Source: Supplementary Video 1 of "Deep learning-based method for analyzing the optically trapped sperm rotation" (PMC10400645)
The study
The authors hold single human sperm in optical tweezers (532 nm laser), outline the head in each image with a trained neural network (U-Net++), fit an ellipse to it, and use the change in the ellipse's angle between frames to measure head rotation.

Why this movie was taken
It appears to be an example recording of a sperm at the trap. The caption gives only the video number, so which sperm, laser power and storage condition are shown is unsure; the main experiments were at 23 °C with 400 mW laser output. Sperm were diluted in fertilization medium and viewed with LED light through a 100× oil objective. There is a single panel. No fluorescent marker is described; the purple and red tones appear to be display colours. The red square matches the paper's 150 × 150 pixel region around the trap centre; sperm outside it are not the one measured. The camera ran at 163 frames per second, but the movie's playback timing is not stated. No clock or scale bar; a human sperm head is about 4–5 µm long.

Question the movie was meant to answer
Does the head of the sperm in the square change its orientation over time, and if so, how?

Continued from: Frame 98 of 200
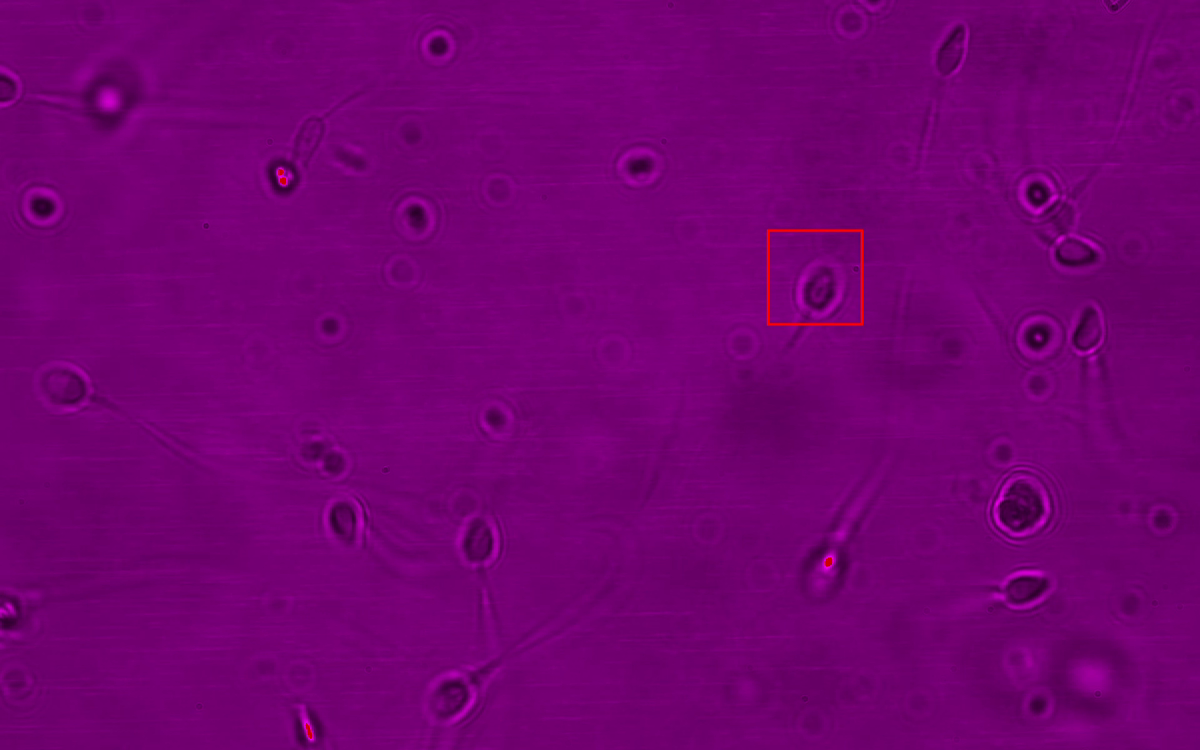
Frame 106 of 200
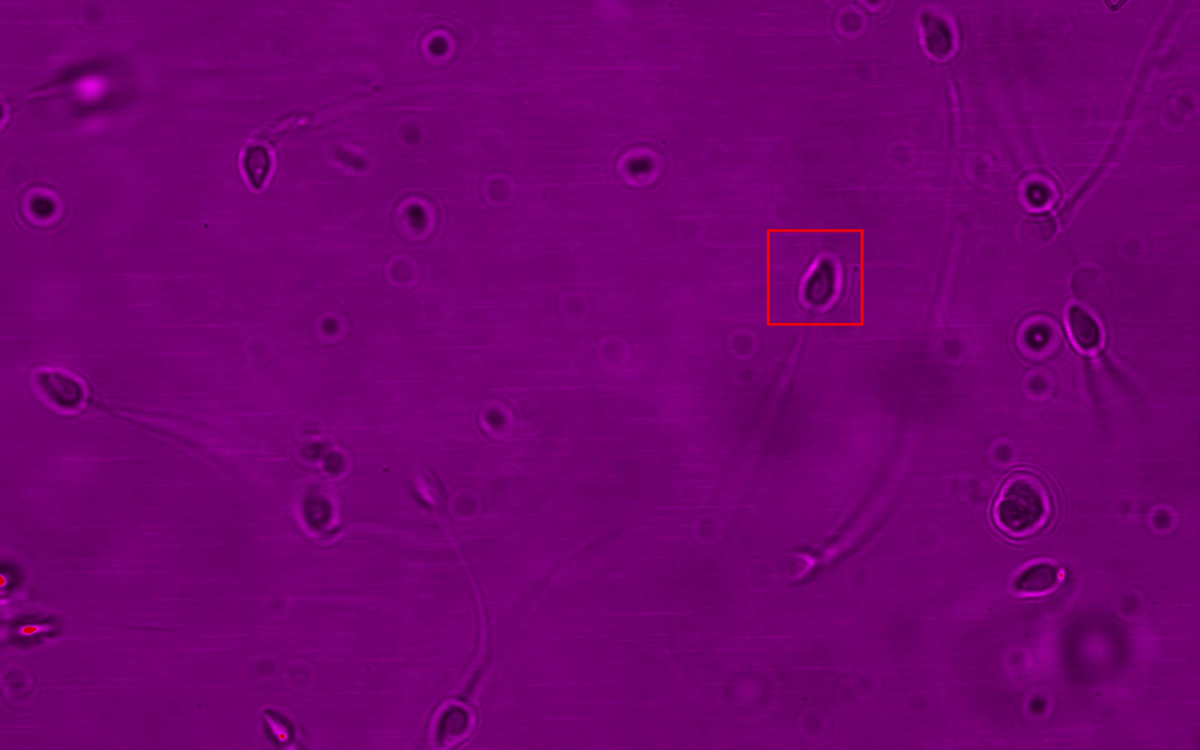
The trapped sperm swings back to its tapered view, as it has done several times before, while its in-plane angle changes little. Its soft oval head becomes a sharp, narrow, slightly bent teardrop pointing away from the neck. The flagellum comes into view with it as a long, faint, doubled line, nearly in line with the head. The neck kink has therefore eased, as expected if the bend has travelled down the tail or reversed. Roll and tail visibility have again changed together, but defocus may produce that pairing and earlier views broke it.

Oval and teardrop have alternated at each of the last few jumps. This suggests a repeating cycle, but sampling this sparse could hide extra cycles and cannot separate full turns from back-and-forth rolling.

An untrapped sperm above the granular cell pivots counterclockwise by roughly 40° about a nearly fixed neck, its tail fanned behind, so large head swings need no laser. The free swimmer below the box turns its head sideways as its flagellum curves.

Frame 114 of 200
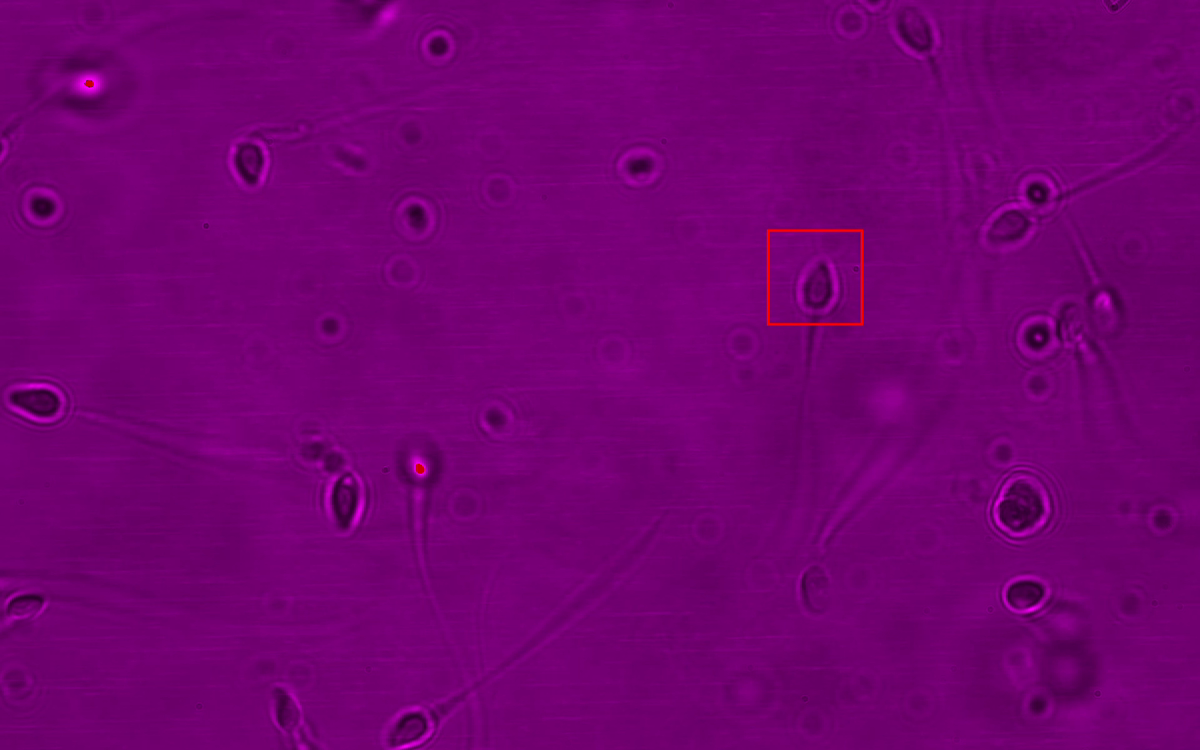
The trapped sperm swings back toward upright without returning to its broad view, which breaks the recent alternation. Its head pivots counterclockwise by a little over 10°, ending about 10° from vertical, but stays a tapered, now more symmetrical, teardrop. My suggestion of a repeating oval-teardrop cycle is therefore weaker: either rolling and rocking do not keep a fixed phase, or the sparse jumps skip an oval view. The earlier bent outline was probably an intermediate roll angle.

The flagellum swings with the head, its first stretch now leaving the neck almost straight down its axis before fading into faint, doubled lines. Neck and head stay aligned, as expected once a dynein-driven bend near the base has moved on. A tapered head again comes with a visible tail, though broad heads have sometimes shown one too.

The free swimmer below the box, its flagellum straighter, turns its head downward and out of focus. The sperm beneath the granular cell rounds up.

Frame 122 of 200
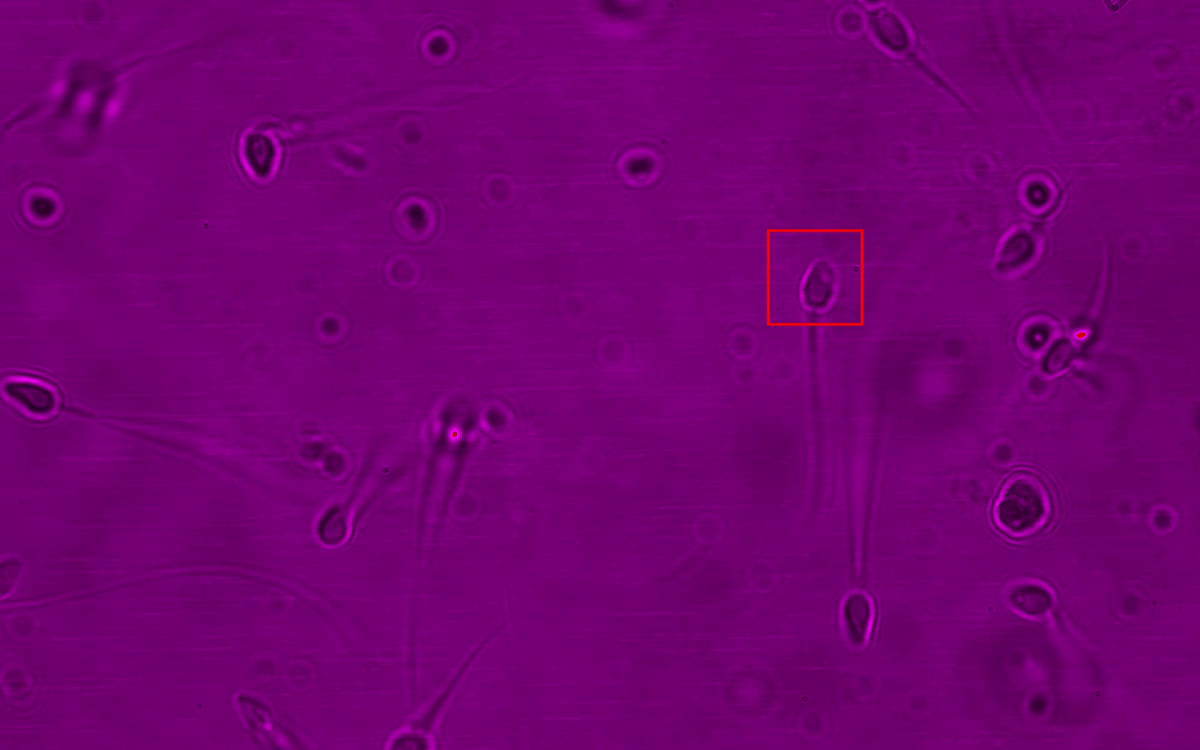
The trapped sperm changes its roll view slightly while barely pivoting: its head leans about 5° further clockwise and stays tapered rather than broadening. The outline becomes a little slimmer and its rim thinner and sharper, and one flank now runs straighter to the tip. A pale patch appears off-centre inside the front half, so the head has lost the near symmetry it had, probably because it refracts light differently at this roll angle, though a small change of depth could contribute. The flagellum leaves the neck as a straighter, doubled line running almost directly behind the head, so a bend has probably travelled on or reversed. Head and tail thus move differently: the tail turns slightly the other way as the head tips, a small bend at the neck.

Three tapered views in a row now argue further against a strict alternation of oval and teardrop.

The free swimmer below returns to focus as a sharp teardrop and advances about one head length, its tail swinging into line behind it. It thus moves through depth and travels, whereas the trapped cell mainly turns. Again, one jump hides direction and rate.

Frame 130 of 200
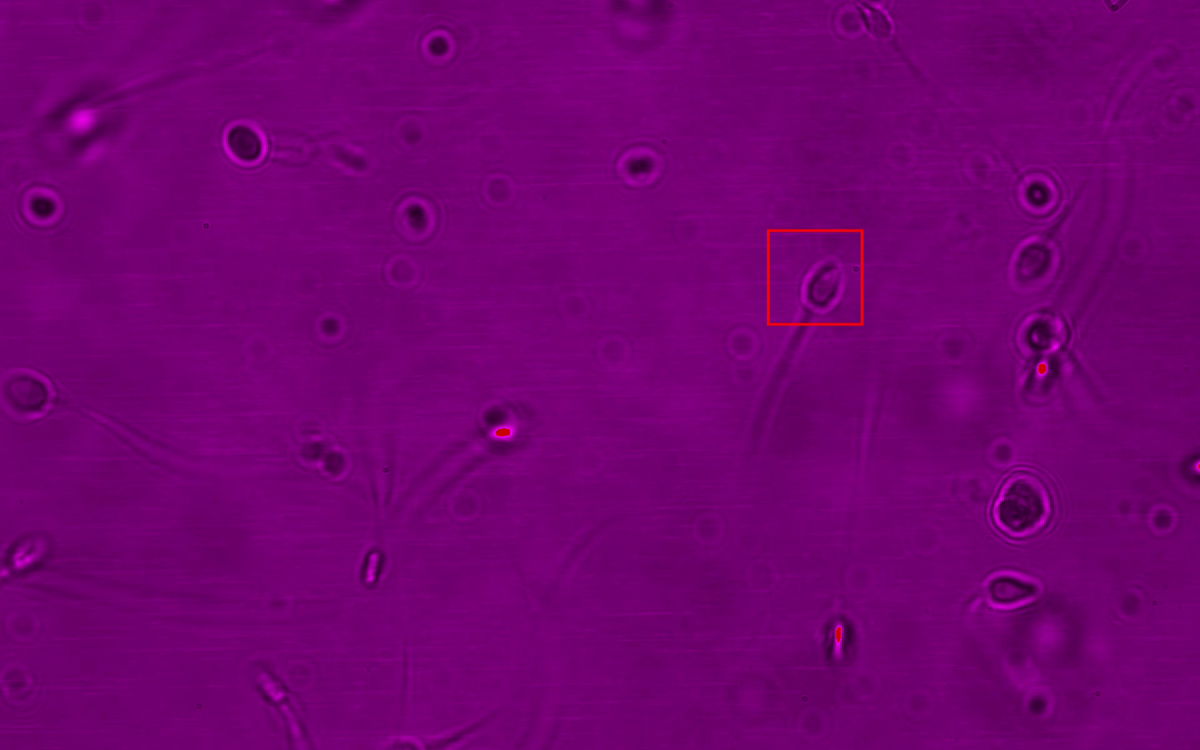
The trapped sperm now pivots with little obvious roll, the reverse of the last interval. Its head leans clockwise by a further 10° or so, to about 23° from vertical, keeping nearly the same width and the paler patch in its front half, and its centre hardly moves. The first stretch of tail swings about twice as far, some 20°, in the same rotational sense, so the tail ends up trailing obliquely on the opposite side of the trap from the head's tip and curves gently downward before fading. The whole cell has turned about the trap, and the tail has led the head, as expected if sideways thrust from a dynein-driven bend supplies the torque. Pivoting and rolling can therefore change separately between samples, further weakening a fixed phase between them.

The free swimmer below advances about half a head length and rolls from teardrop to a bright, narrow profile, probably edge-on. The trapped head has not shown that view in the sampled frames. In other work, a single tight trap turns flattened red blood cells edge-on (PMC9867239), so laser alignment probably does not dominate here. Sparse jumps could still hide edge-on moments.

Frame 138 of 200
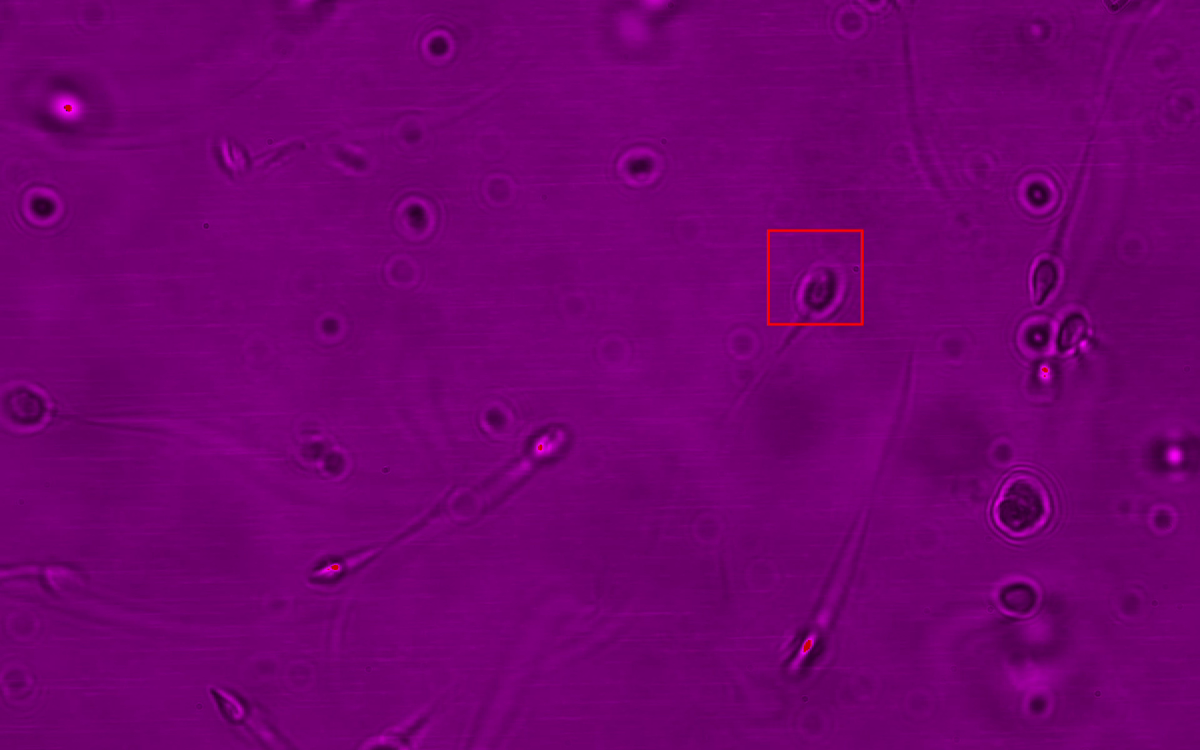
The trapped sperm keeps beating while its head turns only a little, so a steady head angle does not mean an idle motor. Its flagellum swings from a downward curve to a straighter, more oblique path, reaching roughly 5-10° further to the side and fading farther from the neck. The head leans clockwise by a few degrees more, to about 25-30°, its centre shifting only slightly, so neck and head are bent a little. A dynein-driven bend has probably travelled along or reversed, and its sideways forces may have briefly balanced, or the head may have turned and come back between samples. The head becomes a slightly broader oval and its interior darkens around a pale curved band, suggesting a small roll or depth change that the fitted angle would barely register.

The free swimmer below pivots clockwise by about 25° and advances a little, still narrow and bright, as its long flagellum comes into focus behind it. The sperm beneath the granular cell goes from teardrop to small oval again without travelling, so it may be tethered. The change again comes in one jump.

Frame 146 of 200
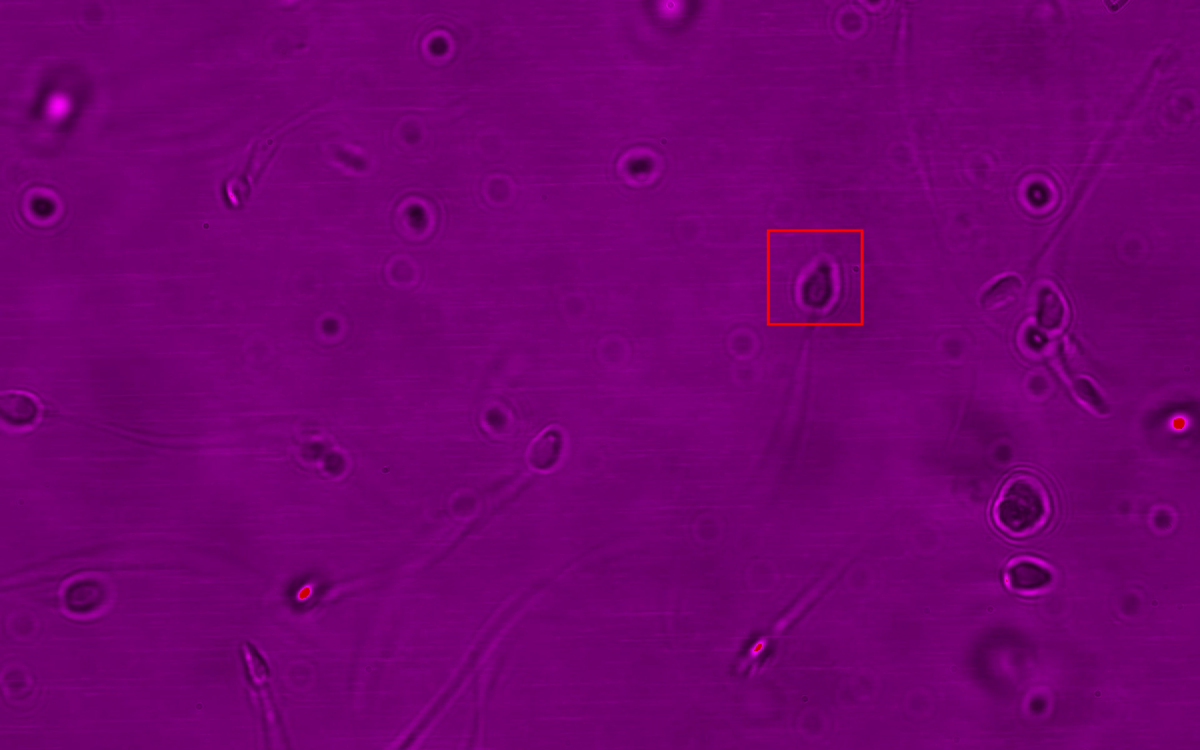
The trapped sperm combines a pivot with a probable roll, ending the pause in head angle. Its head swings back counterclockwise by roughly 10° toward vertical, and the broad oval becomes a darker, tapered teardrop, while its centre stays in the trap. The flagellum swings further than the head, by some 20°, from a straight oblique path to a faint, doubled line trailing almost directly downward. Head and tail again return together, so a reversing or travelling dynein-driven bend probably supplied the torque. Rocking without a lasting net turn still fits best, though the single jump could hide a fuller rotation.

Free cells show that the same motor produces such turns without a trap. To the left of the free swimmer below the box, one sperm keeps its head in place yet changes from a bright, narrow profile to a broad oval. The swimmer itself advances about one head length, still narrow and bright, and veers further clockwise.

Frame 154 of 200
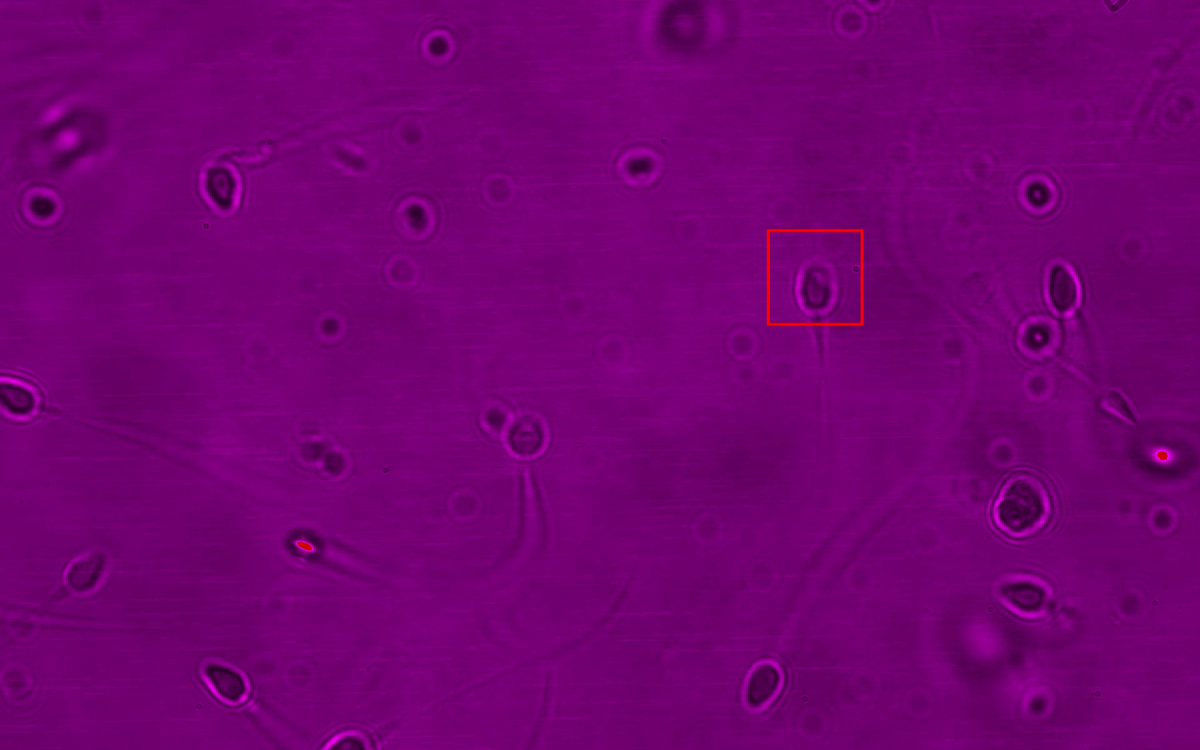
The trapped sperm rolls back toward its broad face as it finishes swinging upright. Its dark teardrop becomes a rounder oval with a pale internal pattern, and its long axis turns counterclockwise by another 10° or so to near vertical, while its centre stays in the trap. The flagellum swings from an oblique, doubled line to a single, nearly straight one directly behind the neck, so a dynein-driven bend has probably passed on or reversed. The tail stays visible behind a broad head, further weakening my early pairing of roll with tail visibility. The head returns to an angle it has held before, which favours rocking over steady in-plane rotation, though a single jump could hide a full turn.

The free swimmer below goes from a bright, narrow profile to a broad oval and veers back counterclockwise, advancing less than one head length. The sperm beneath the granular cell shifts about half a head length away from it, so any tether must be loose.

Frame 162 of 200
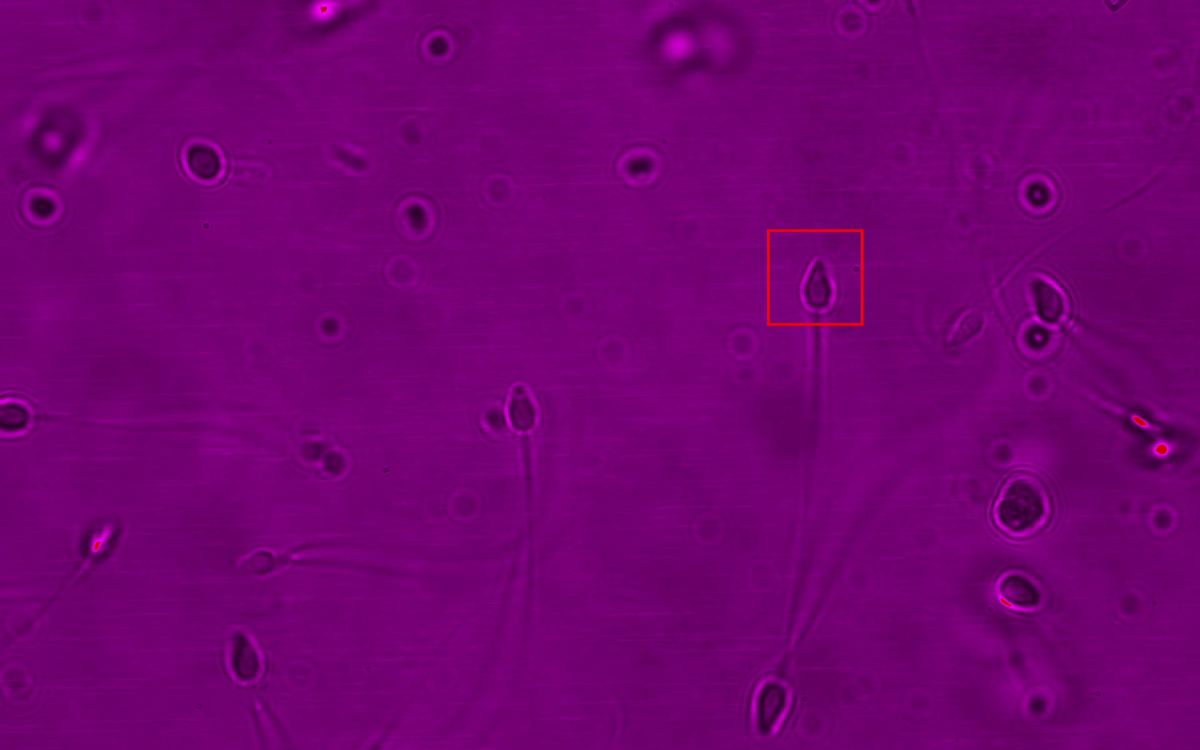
The trapped sperm mainly rolls while its head angle hardly changes. Its rounded oval becomes a sharp, narrow teardrop pointing away from the neck, still near vertical and with its centre held. The flagellum, previously fading soon after the neck, now runs almost straight behind the head for six or more head lengths, so bends are shallow here and more of the tail lies in focus. A tapered head again comes with a clearer tail, which partly revives that loose pairing, although a depth shift could sharpen both. The fitted in-plane angle would largely miss this roll.

Far down, the trapped cell's tail appears to cross or overlap the flagellum of the free swimmer below, near that cell's neck. Contact could exchange forces, but they may lie at different depths.

The untrapped sperm to the left of the box also goes from rounded to tapered as its tail straightens, advancing about half a head length beside a stationary particle. Such a roll therefore needs no laser. One jump still hides its direction.

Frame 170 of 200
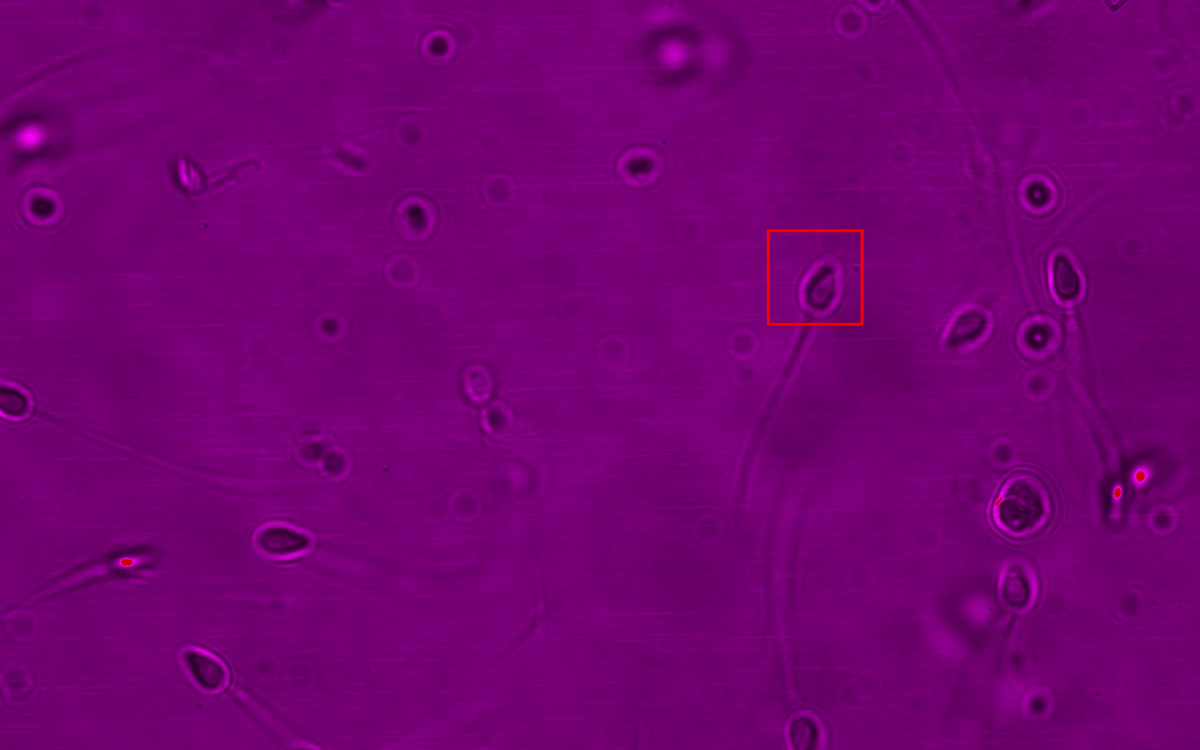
The trapped sperm tips clockwise again as its flagellum bends, so the near-vertical posture was one pause in the rocking. Its head leans by roughly 15-20° while its centre stays in the trap, and the straight tail becomes a smooth arc sweeping to the opposite side before fading. Neck and tail turn with the head, as expected if a dynein-driven bend supplies the torque. The sharp, symmetrical teardrop becomes a fuller, lopsided one, probably an intermediate roll angle.

The trapped cell's tail no longer overlaps that of the free swimmer below, which advances and turns. Any contact was therefore brief, or the tails merely crossed at different depths; lasting attachment is unlikely.

The untrapped sperm to the left of the box shifts nearly one head length past its stationary particle and becomes a faint, small oval, probably rolling or leaving focus. The trapped cell, by contrast, again turns without travelling. One jump still hides the path and rate.

